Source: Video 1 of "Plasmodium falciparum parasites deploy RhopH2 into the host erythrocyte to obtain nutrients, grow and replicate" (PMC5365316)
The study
The authors tag RhopH2 in Plasmodium falciparum with HA and a glmS ribozyme (line RhopH2-HAglmS), so that adding glucosamine lowers its expression, and test what the protein does during the parasite's cycle in human red blood cells.

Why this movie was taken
It is part of live filming of late schizonts (mature parasites holding daughter merozoites) at the end of the second cycle, with 0 or 3 mM glucosamine. The caption gives no glucosamine for this movie, while Video 2 is labelled as treated, so this is most likely the untreated control. Late schizonts were watched until they looked ready to rupture, then recorded. Cells lie as a monolayer in a dish at 37 °C, filmed at 4 frames per second on a Zeiss AxioObserver Z1. Single grey panel, apparently transmitted light, with no fluorescent marker described. The printed clock runs from 0 to 111 s; no scale bar is visible. Any white arrows were added by the authors.

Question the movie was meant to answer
How do the schizont, its merozoites and the nearby red cells behave over this period when RhopH2 has not been knocked down?

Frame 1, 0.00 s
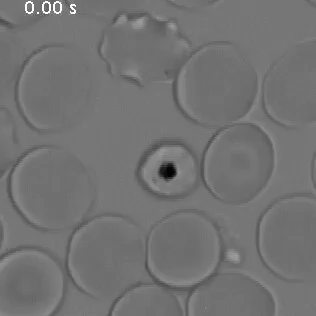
A late *Plasmodium falciparum* schizont sits among red cells that its daughters could invade. It is compact, smaller across than its neighbours, and its single dark core is hemozoin, the crystallised heme left from digesting hemoglobin. Pooled hemozoin fits a parasite that has finished feeding and divided, although single merozoites cannot be resolved inside it.

In other work, egress begins with a kinase and protease cascade: the vacuole membrane breaks down, then the red cell membrane ruptures and scatters the merozoites. Each one must soon attach to a fresh red cell, deform it, turn its apex toward it and enter, using proteins released from micronemes and rhoptries. RhopH2 is a rhoptry protein that, with its RhopH partners, is carried into the new host cell and helps build the channels that let nutrients in. Filming probably untreated parasites gives the baseline for asking whether losing RhopH2 impairs egress, invasion or only later growth.

At this moment the schizont is still sealed, with a continuous outline and no merozoites spread around it. Most neighbours are smooth and round, so they look like available hosts. One red cell is already crenated before any rupture here, so its spikes cannot be a response to this schizont's merozoites.

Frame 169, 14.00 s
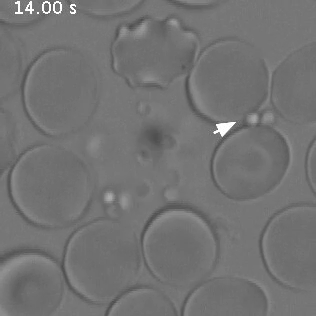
The schizont has ruptured and its merozoites are already engaging new hosts. It is sealed at 0.25 s; by 0.50 s its outline is gone and merozoites are thrown out on both sides of the hemozoin, and by 1 s at least a dozen separate, refractile merozoites are spread across about two schizont widths. Release within a quarter second fits stored tension in a weakened red cell membrane, since merozoites have no swimming organelle. The hemozoin stays behind as a fading, drifting residual body, partly out of focus.

One merozoite touches a smooth red cell on the far side of the hemozoin from about 6 s and leaves it after 9.5 s without a lasting dent. From about 8 s another sits where two red cells meet, and a second joins it at 10.5-11 s. The upper cell darkens and indents beneath one of them from 10.25 s, most deeply at 11.5-12 s, then smooths by 14 s with both merozoites still outside. This fits the brief deformation before entry, in other work driven by the parasite's actomyosin motor and surface-binding ligands, but entry is not yet shown. Egress and first contact therefore proceed within seconds in this probably untreated parasite. A similar bright body lay beside a lower red cell before rupture, so not every such body need come from this schizont.

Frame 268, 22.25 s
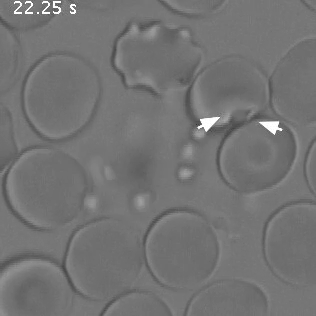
The upper red cell is now being strongly deformed by the two merozoites held against it. The first presses into its edge by about 16.75 s; the second, resting nearer the lower cell, swings up against the same edge at 19.5-19.75 s. The dent becomes a sharp notch by 20.75 s, and from 21.5 s the membrane folds across both sites until the whole cell looks buckled and shorter at 22.25 s. This is larger than the earlier dent that had smoothed by 14 s, so contact has progressed from weak, reversible engagement.

In other work, such wrapping depends on merozoite ligands binding red cell receptors and on the parasite's actomyosin motor, and stronger deformation goes with successful entry (PMC4344246). That is probably happening here, but the apex cannot be resolved. The merozoites are hard to separate from the folds, so this does not yet show entry.

The lower red cell stays smooth although it lies against the same site, which suggests a response local to the engaged host. The smooth cell beyond the hemozoin is touched again, by a merozoite lying against its edge at about 18-20.25 s, where the contact darkens; it lets go by 20.5-21 s, leaving a smooth outline. Other merozoites drift free, several close to the deformed cell.

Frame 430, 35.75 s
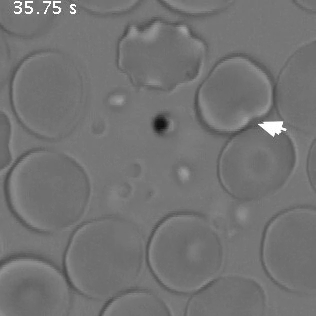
The upper red cell has probably been entered by one merozoite and perhaps by two. The violent buckling relaxes by 23 s, leaving one merozoite seated in a notch at the cell's edge. It stays lodged there to about 30.5 s while its visible part shrinks, and from about 31.5 s no separate body is clear outside, although the dent remains. In other work, deformation gives way to a tight junction of rhoptry neck proteins and AMA1, through which the actomyosin motor pulls the parasite into a forming vacuole in about 10 s (PMC4344246). Roughly 9 s from seating to disappearance fits this, though loss of focus or overlap with the fold remains possible.

The other marked merozoite can no longer be told apart after the buckling. From about 24.75 s a small rounded body appears inside the host, just beneath the seated merozoite, and it keeps nearly the same place to 29 s while free merozoites drift. It could be that other merozoite, already internalised during the buckling, although one lying above or below the cell, or a membrane fold, could look similar. The two cannot be told apart through the folds, so which entered first is uncertain.

The host has not crenated. The hemozoin body returns sharply into focus, so its earlier fading was defocus rather than breakdown.

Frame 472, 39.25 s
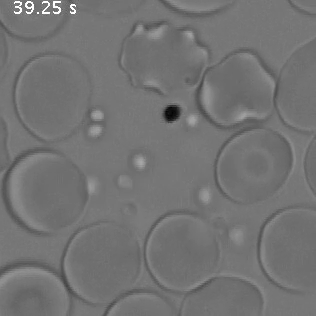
The engaged upper red cell is probably starting echinocytosis, the whole-cell shrinkage and spiking that often follows invasion. From about 37.50 s its edge becomes angular, and by 39.25 s there are shallow concavities between blunt corners well away from the original dent, which has itself widened. A change spreading around the cell differs from the earlier buckling, which centred on the attached merozoites. In other work, echinocytosis starts on average 31-38 s after entry is complete and is attributed to rhoptry discharge; it persists when calcium inside the red cell is chelated, so injected rhoptry lipids are suspected rather than calcium (PMC4344246). Onset only about 6 s after the seated merozoite was lost from view is therefore early, but discharge precedes entry, and two merozoites had engaged this cell.

This strengthens the case for entry but does not prove it, because red cells can also crenate after rhoptry discharge when invasion then stalls. Contact with the drifting crenated cell may add to the concavity on that side.

Other merozoites remain outside, drifting in and out of focus. One comes into view near this host and stays beside the hemozoin body; others lie close to or against cells farther away, whose outlines remain smooth, so contact there has not yet produced strong deformation.

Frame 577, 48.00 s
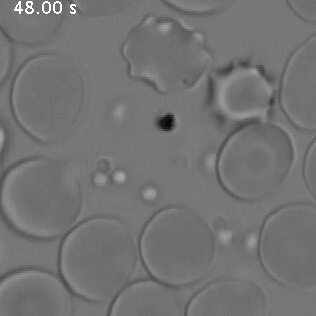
The engaged upper red cell has now undergone full echinocytosis. Its edge is roughly hexagonal at 40.75 s, the corners sharpen into points by 43.75 s, and by 45 s short spikes surround a compact, rounded core. Little changes after that, so most of the conversion takes about 5 s. An imbalance between the membrane leaflets can drive spikes, and rhoptry lipids delivered by a merozoite could supply it here; this is a guess, although the source of these lipids and the small effect of chelating calcium fit other work (PMC4344246). The smaller outline could mean water loss, but the cell has also rounded up, so volume loss cannot be measured here.

The spiking deepens as the host pulls away from the already crenated cell, so continued contact with that cell is not needed to sustain it. The other neighbours stay smooth, which argues against a general change in the medium and for a trigger delivered by a merozoite. The body seen earlier inside this host cannot be made out in the contracted core, so successful entry remains probable rather than proven.

The remaining merozoites drift, some in loose groups. One lies against the smooth red cell below the host without clearly denting it.

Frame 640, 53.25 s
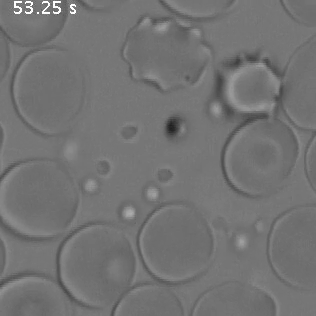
The invaded-looking host holds its echinocyte shape. Its spikes and rounded core barely change over these 5 s, so the rapid conversion has given way to a plateau, with no sign yet of recovery. In other work, recovery takes minutes. The host has drifted against the neighbour on its far side, yet that cell and the one below stay smooth, so touching an echinocyte does not pass on the response. No internal parasite is visible.

The merozoite against the lower red cell fails to engage it firmly. It shifts along that cell's edge, separates by about 52.25 s and ends beside the echinocyte, leaving no dent. This fits weak, reversible contact without the strong deformation seen earlier, and flow or Brownian motion could account for its travel.

Other merozoites remain free, alternating between bright spots and grey discs as their height changes. A bright body now overlaps a lower red cell without deforming it; it may lie above or below the cell rather than inside.

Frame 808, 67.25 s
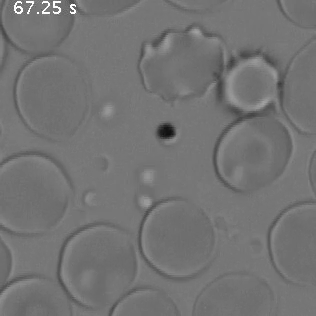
A new contact on the smooth red cell below the host briefly folds that cell's membrane. A free merozoite meets its far edge at about 57.25 s, and at 57.50 s the margin there is drawn into a sharp, dark dent around it. The dent eases within about half a second to a shallow cup that flattens by 59 s, leaving the merozoite outside. This fits active but reversible deformation, as on the first host at 11.5-12 s, rather than passive touching. The merozoite stays at or just off this edge to 63 s; from 63.5 s a bright body overlaps the margin, and by 67.25 s it lies within the outline, shifting from frame to frame. Without renewed buckling or a fixed entry site, this looks more like a merozoite sliding over or under the cell than invasion, so the early deformation probably did not lead to a junction.

The invaded-looking host stays in its echinocyte state, about 20 s after its spikes formed. Its core becomes slightly rounder, but there is no return toward a smooth disc. The previously crenated cell drifts back against it by about 62.5 s without visibly changing its state. No parasite can be resolved inside.

The bright body overlapping another lower red cell similarly shifts across it without deforming it, which argues against firm attachment. Other merozoites remain free, one now touching a smooth neighbour.

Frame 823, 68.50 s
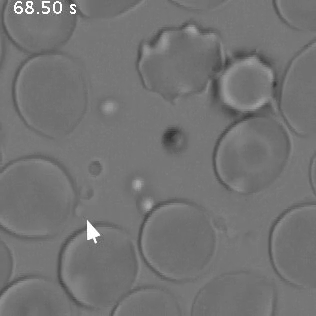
The smooth red cell on the far side of the hemozoin body from the echinocyte, touched twice earlier and released, is being contacted again as a second possible host. One merozoite lies just off that cell at 67.25 s. By 67.75 s two small bodies sit at or beside its margin, and they remain there at 68.50 s, when the authors' arrow marks the site. The membrane shows no clear dent, so this is at most early attachment, before the deformation seen on the first host. In other work, such contact begins with low-affinity binding by surface proteins and strengthens as micronemal ligands engage. Drift probably brought the merozoites there.

Another merozoite stays against a lower red cell, also without denting it. The body within the outline of the cell below the echinocyte shifts back toward the margin and fades, which supports sliding over or under that cell rather than entry. The echinocyte is unchanged.

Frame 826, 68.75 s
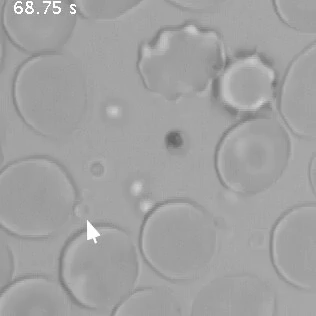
The merozoite at the marked red cell stays against its margin over this quarter second, with no clear dent, so the contact is still at most early attachment. The second small body beside it has nearly faded from view, probably by shifting in height, so only one merozoite can now be placed at this site with any confidence. A quarter of a second is too short to tell a ligand-held merozoite from one that is merely resting there. Strong, persistent deformation, as on the first host, would be better evidence of engagement.

The echinocyte keeps its spikes, and the merozoite touching a lower red cell still does not dent it. At the cell below the echinocyte, bright signal now lies on both sides of the margin, as expected of a merozoite straddling the edge above or below the cell, and a second faint body shows well inside the outline. Neither deforms the cell, so neither looks like entry. The brightening of the whole field is an imaging change, not a cell response.

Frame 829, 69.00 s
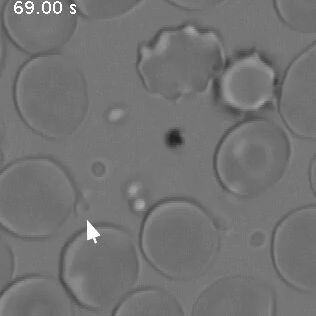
The merozoite at the marked red cell stays against its margin over this quarter second, and the membrane is still not clearly dented, so the contact has not visibly progressed beyond possible early attachment. A faint second body is again discernible just beside it. This fits a merozoite that had shifted in height rather than entered or left, although it is too faint to follow securely.

By contrast, the merozoite touching the lower red cell now sits slightly off its edge, close to a second free merozoite, and leaves the outline smooth. That suggests a loose contact that Brownian motion or flow can undo, though so small a shift could reverse.

The signal straddling the margin of the cell below the echinocyte is weaker outside than before but still present, and the second body within the outline is brighter. The cell's shape does not respond to either, which fits merozoites above or below it. The echinocyte keeps its spikes. The hemozoin looks darker and more compact because focus and exposure changed.

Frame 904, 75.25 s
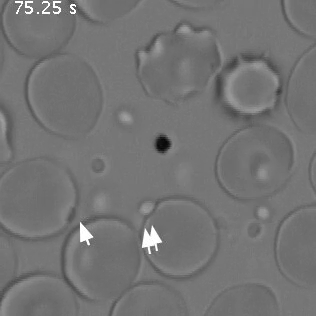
A second red cell, on the far side of the hemozoin from the echinocyte, now responds strongly to its merozoite, so the contact marked since 68.50 s was real engagement. Its margin folds inward by 70 s, and from about 71.25 s a small dark body sits in the notch. By 75.25 s this is a flattened crescent at the margin under a nearly smooth outline. Deformation easing around a fixed body fits junction formation and early entry, probably with the actomyosin motor pulling, but a merozoite folded beneath the edge could look the same. The neighbouring bright body stays free.

A third red cell, the lower one with only loose contact earlier, is deeply dented at 74.25 s by a merozoite that reached its edge at 73.75 s. The dent largely springs back within a second, leaving the merozoite outside. This fits transient, elastic deformation before firm attachment; whether it is the same merozoite as the one touching this cell at 68 s is unclear, because that one drifted off and out of focus.

At the cell below the echinocyte, the body straddling the margin emerges outside by 70.75 s, so it had been above or below the cell, not inside. The echinocyte keeps its spikes, and neither newly contacted cell has crenated.

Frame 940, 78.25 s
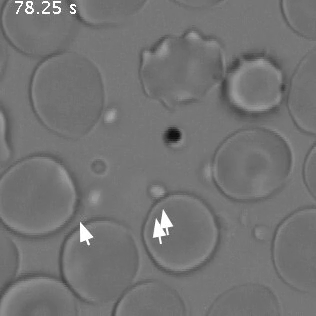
The second host sheds its deformation, but whether its merozoite enters is unresolved. The dark body at its margin persists, with some renewed folding at 76.25 s, then projects outside the outline by 76.75 s. The projection narrows to a small wedge by 77.75 s and is barely traceable at 78.25 s on a nearly smooth, rounded edge. A body folded into the edge at 75.25 s and outside it soon after weakens my reading of early entry then. The shrinking wedge could be a merozoite now being pulled through its junction, but detachment or a shift in height would look similar. No parasite is visible inside, and the cell has not crenated.

The merozoite on the third red cell can be followed without a break from its dent at 74.25 s. It moves along that cell's edge toward the hemozoin, without denting it again. It stays in close contact, so weak, mobile adhesion is plausible, although drift or host rotation could also carry it.

Another merozoite drifts up to a smooth neighbour without deforming it. The echinocyte keeps its spikes.

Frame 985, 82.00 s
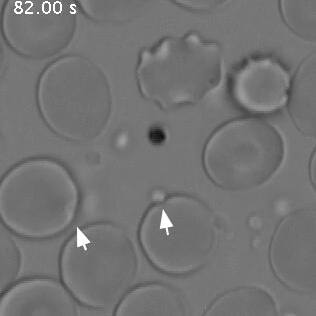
The merozoite on the third red cell stays attached and begins to deform its host again. It holds almost the same place on the margin from 78.25 s, and by 82.00 s the membrane beneath it is drawn into a small, sharp notch. Staying put while free merozoites drift nearby favours ligand-held adhesion over the mobile contact I suggested earlier. The notch is shallower than the dent at 74.25 s and appears only at the end, so it could be renewed deformation or the first step toward a junction; the merozoite is still outside.

At the second host a low bump still marks the contact site at 78.50 s and is gone by about 79 s, leaving a smooth edge. The cell remains uncrenated, with no parasite clearly visible inside, so entry is still unresolved. A free merozoite comes close to its margin by about 80 s, then fades out of focus without denting it.

The merozoite beside the smooth cell near the hemozoin drifts away, showing that this contact was weak. The echinocyte separates from the previously crenated cell and keeps its spikes, while the smooth cells against it do not respond.

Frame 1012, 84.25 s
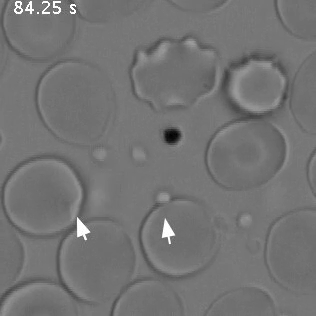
The merozoite on the third red cell deforms its host more strongly, but the membrane lets go again. The notch deepens from 82.25 s, and by 83.25-83.50 s a dark fold lies beneath the merozoite. It fades by 83.75 s, and by 84.25 s the merozoite sits outside on a nearly smooth margin. The renewed dent at 82.00 s was therefore another reversible cycle, not visible entry. Repeated push and recoil at almost the same place fits ligand-held attachment with intermittent actomyosin force on an elastic membrane, and no lasting junction is yet evident.

The second host is changing shape with no merozoite visible outside the marked site. From about 83.25 s its margin there flattens below a blunt corner, and this persists through 84.25 s. A small dark patch has become distinct just inside this edge by about 83 s and stays beside it. It could be the internalised parasite, which would favour entry, or a shallow membrane fold. The flattening could be early echinocytosis, but it is still local and pressure from the adjoining cell could contribute.

The first echinocyte keeps its spikes.

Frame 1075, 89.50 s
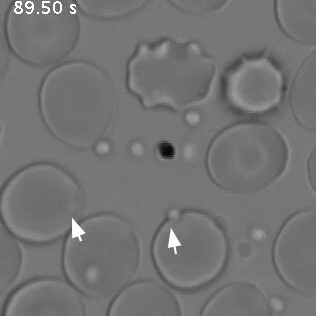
The merozoite on the third red cell is now firmly attached and may be starting to enter. From 84.25 to 86.75 s it sits as a bright bead on a shallowly dented margin. By 87.75 s it is seated in a notch, and by 89.50 s it looks smaller and dimmer, with the host's edge interrupted beneath it. The cell drifts during this time and the merozoite travels with it, which argues strongly for ligand-held attachment. Persistent seating without large recoil fits junction formation, but most of the body is still outside, and defocus could account for the dimming.

The second host's flattened margin becomes rounded again by 88.75 s, which weakens my suggestion of early echinocytosis. The small dark patch inside its marked edge is sharper and rounded from about 85 s, keeps its place near the edge to about 88 s, then fades as focus changes. A rounded body persisting about 5 s just beneath the contact site is better explained by an internalised parasite than by drift, though a membrane fold remains possible.

The first echinocyte keeps its spikes. A free merozoite now touches the smooth cell near the hemozoin without denting it.

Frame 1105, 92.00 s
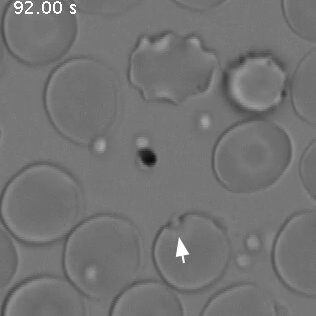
The merozoite on the third red cell is probably now moving into its host. Its bright body, still projecting at 89.50 s, dims and shrinks from about 90.75 s, and by 92.00 s only a small remnant sits between the two dark lips of a gap in the red cell's margin. Other merozoites stay bright at this time, so a field-wide focus change is unlikely, though this one could have tilted or shifted in height. Gradual sinking at a fixed site, without the recoil seen at 84.25 s, fits a tight junction through which actomyosin pulls the parasite. About 4 s have passed since it became seated, so incomplete entry is expected if the usual 10-11 s applies (PMC4344246).

The second host keeps a rounded, uncrenated margin, and no body can now be made out inside it, leaving its entry unconfirmed. The first echinocyte keeps its spikes. The merozoite touching the smooth cell near the hemozoin stays there without clearly denting it, so contact alone has not progressed to strong engagement.

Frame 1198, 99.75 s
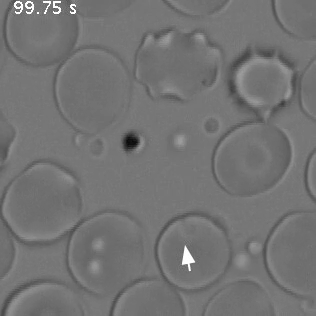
The third red cell has probably taken in its merozoite. The last bright remnant at the margin is gone by 93.25 s, leaving a dark fold that narrows to a small notch by 97.25-98.50 s and is sealed into a smooth edge at 99.75 s. No body appears outside. From about 98.5 s a small rounded body with a pale surround is faintly visible just beneath the closing notch, as expected of a parasite in a new vacuole. From seating to closure took about 12 s, fitting junction-driven entry followed by membrane resealing. This cell has not crenated.

The second host is now changing shape more broadly: from about 97 s its margin flattens between blunt corners on separate sides. A faint rounded spot also shows near its marked edge at about 99.25 s. This probably marks early echinocytosis, so my earlier doubt at 89.50 s was likely too strong, and entry there becomes more plausible.

The first echinocyte's spikes look longer and sharper, and one stays drawn toward the smooth cell below, suggesting adhesion at its tip. The contact on the smooth cell near the hemozoin remains undented, while a bright body moves across another cell's outline without deforming it, so it probably lies above or below.

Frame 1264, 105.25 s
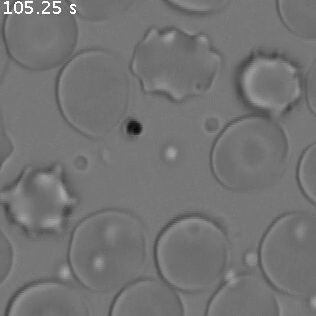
The second host has now undergone full echinocytosis, confirming the early signs at 97 s. Its corners sharpen gradually to 103.50 s, then between 104.25 and 105.25 s the margin draws in sharply, leaving long spikes around a smaller body. Onset came roughly 20 s after its merozoite vanished from the edge, so entry there is now probable, although the folding now hides any body inside. The trigger is probably the same as proposed for the first host, rhoptry material discharged by the merozoite.

The third red cell now gives the best evidence of an internal parasite: the small, rounded body beneath the sealed entry site becomes clear by about 100.5 s, with a pale surround, and stays there, as expected for a parasite in a new vacuole. Free merozoites can look similar out of focus, but they drift. This host remains smooth, so any echinocytosis lags entry.

The merozoite on the smooth cell near the hemozoin comes away, leaving no dent, so that contact was weak. The first echinocyte keeps its spikes.

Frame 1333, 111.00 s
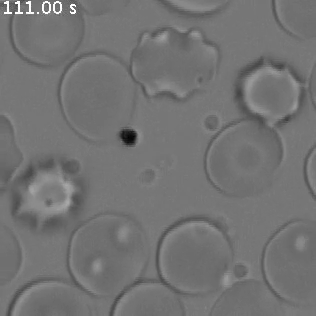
The second host's echinocytosis deepens, again without recovery. Its body contracts further by 106.25 s, and long spikes then surround a small core. A small, round dark body appears inside by about 106 s and remains through 111 s, shifting from near the margin toward the centre as the cell drifts and probably turns. Its persistence supports an internalised parasite, but a spike seen end-on could look similar; the previously crenated cell also contains a small dark spot.

The third red cell stays smooth about 11 s after its entry site sealed. That is not unusual, since in other work echinocytosis starts 31-38 s after entry on average and some invaded cells never crenate (PMC4344246). The rounded body beneath the site keeps its place and stays visible to the end, which supports a parasite inside the cell. A free merozoite near its opposite margin leaves no dent. The first echinocyte keeps its spikes, one still touching the smooth cell below.

By the end, this probably untreated schizont has ruptured and released merozoites that probably invaded three red cells, two of which crenated. RhopH2's later role in nutrient uptake lies beyond this time window.

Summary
A mature *Plasmodium falciparum* schizont depends on rupture to free its merozoites, which cannot swim and must grip a red cell, deform it and enter. Here the schizont ruptured between 0.25 and 0.50 s, leaving its hemozoin behind. Two merozoites dented a first red cell at 10-13 s, then buckled it, most strongly at 21.5-22.5 s. One stayed seated at its edge from 23 s and was lost from outside at about 31.5 s, while a rounded body showed inside at 25-29 s; the host became a spiky echinocyte between 37.5 and 45 s. A second cell, touched and released twice before 21 s, folded around a merozoite from 70 s, lost sight of it by 79 s, showed a small body inside its edge at about 83-88 s and crenated fully by 105.25 s. A third was dented and released at 74 s and again at 83 s by the same merozoite, which seated at 87.75 s and sank in; the site closed by 99.75 s over a rounded body. That cell stayed smooth. A fourth was sharply dented at 57.5 s but recoiled without visible entry. In other work, ligands, the actomyosin motor and rhoptry discharge drive these steps; none was imaged here.

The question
Partly answered. If this is the untreated control, RhopH2-expressing parasites can egress abruptly, engage hosts within seconds and probably invade three red cells, two of which then crenate. Egress is clear by 0.50 s, and crenation is clear at 45-48 s and 105.25-111 s. Entry is inferred: the third host gives the best sequence (87.75-99.75 s, with a rounded body beneath the site from about 98.5 s to the end), and bodies inside the other two are fainter or intermittent. In the companion treated film the merozoites stay clumped for about 68 s and none visibly enters, but it shows one schizont with few smooth red cells close by, so the pair cannot show that RhopH2 is needed. In another study, RhopH2 knockdown left egress and invasion intact (PMC5349850). Many ruptures per condition are required. Echinocyte recovery and nutrient uptake fall outside these 111 s.

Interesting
1. Echinocytosis did not follow entry at a fixed delay: about 6 s after the last visible merozoite in the first host, about 20 s in the second, none about 11 s after sealing in the third. The average elsewhere is 31-38 s (PMC4344246), so the first two were early and the third was filmed too briefly to judge. The clock may start at rhoptry discharge rather than entry, and two merozoites may have hastened the first; this is a guess. Because chelating red cell calcium did not prevent spiking in that study, labelled rhoptry contents or lipids, filmed until recovery, would test it better than a calcium dye.

2. The third host was dented and recoiled repeatedly before probable entry. The merozoite may pull intermittently until a junction forms. It can be followed in every quarter-second frame from 73.75 s to about 92 s apart from one dim frame, so I am confident that one merozoite made both dents and then seated. Cytochalasin D is already known to weaken deformation (PMC4344246). A labelled junction protein, with and without a block of AMA1-RON2 binding, would show whether recoil stops when the junction forms.

3. Two merozoites engaged the first host, and a body appeared inside while another was still seated at the edge. Both may have entered the same cell; this is uncertain because the folds hide the handover and the body was visible for only about 4 s. Fluorescent merozoites would show whether one or two parasites are inside, and placing single or paired merozoites with optical tweezers would test whether they help or hinder each other.

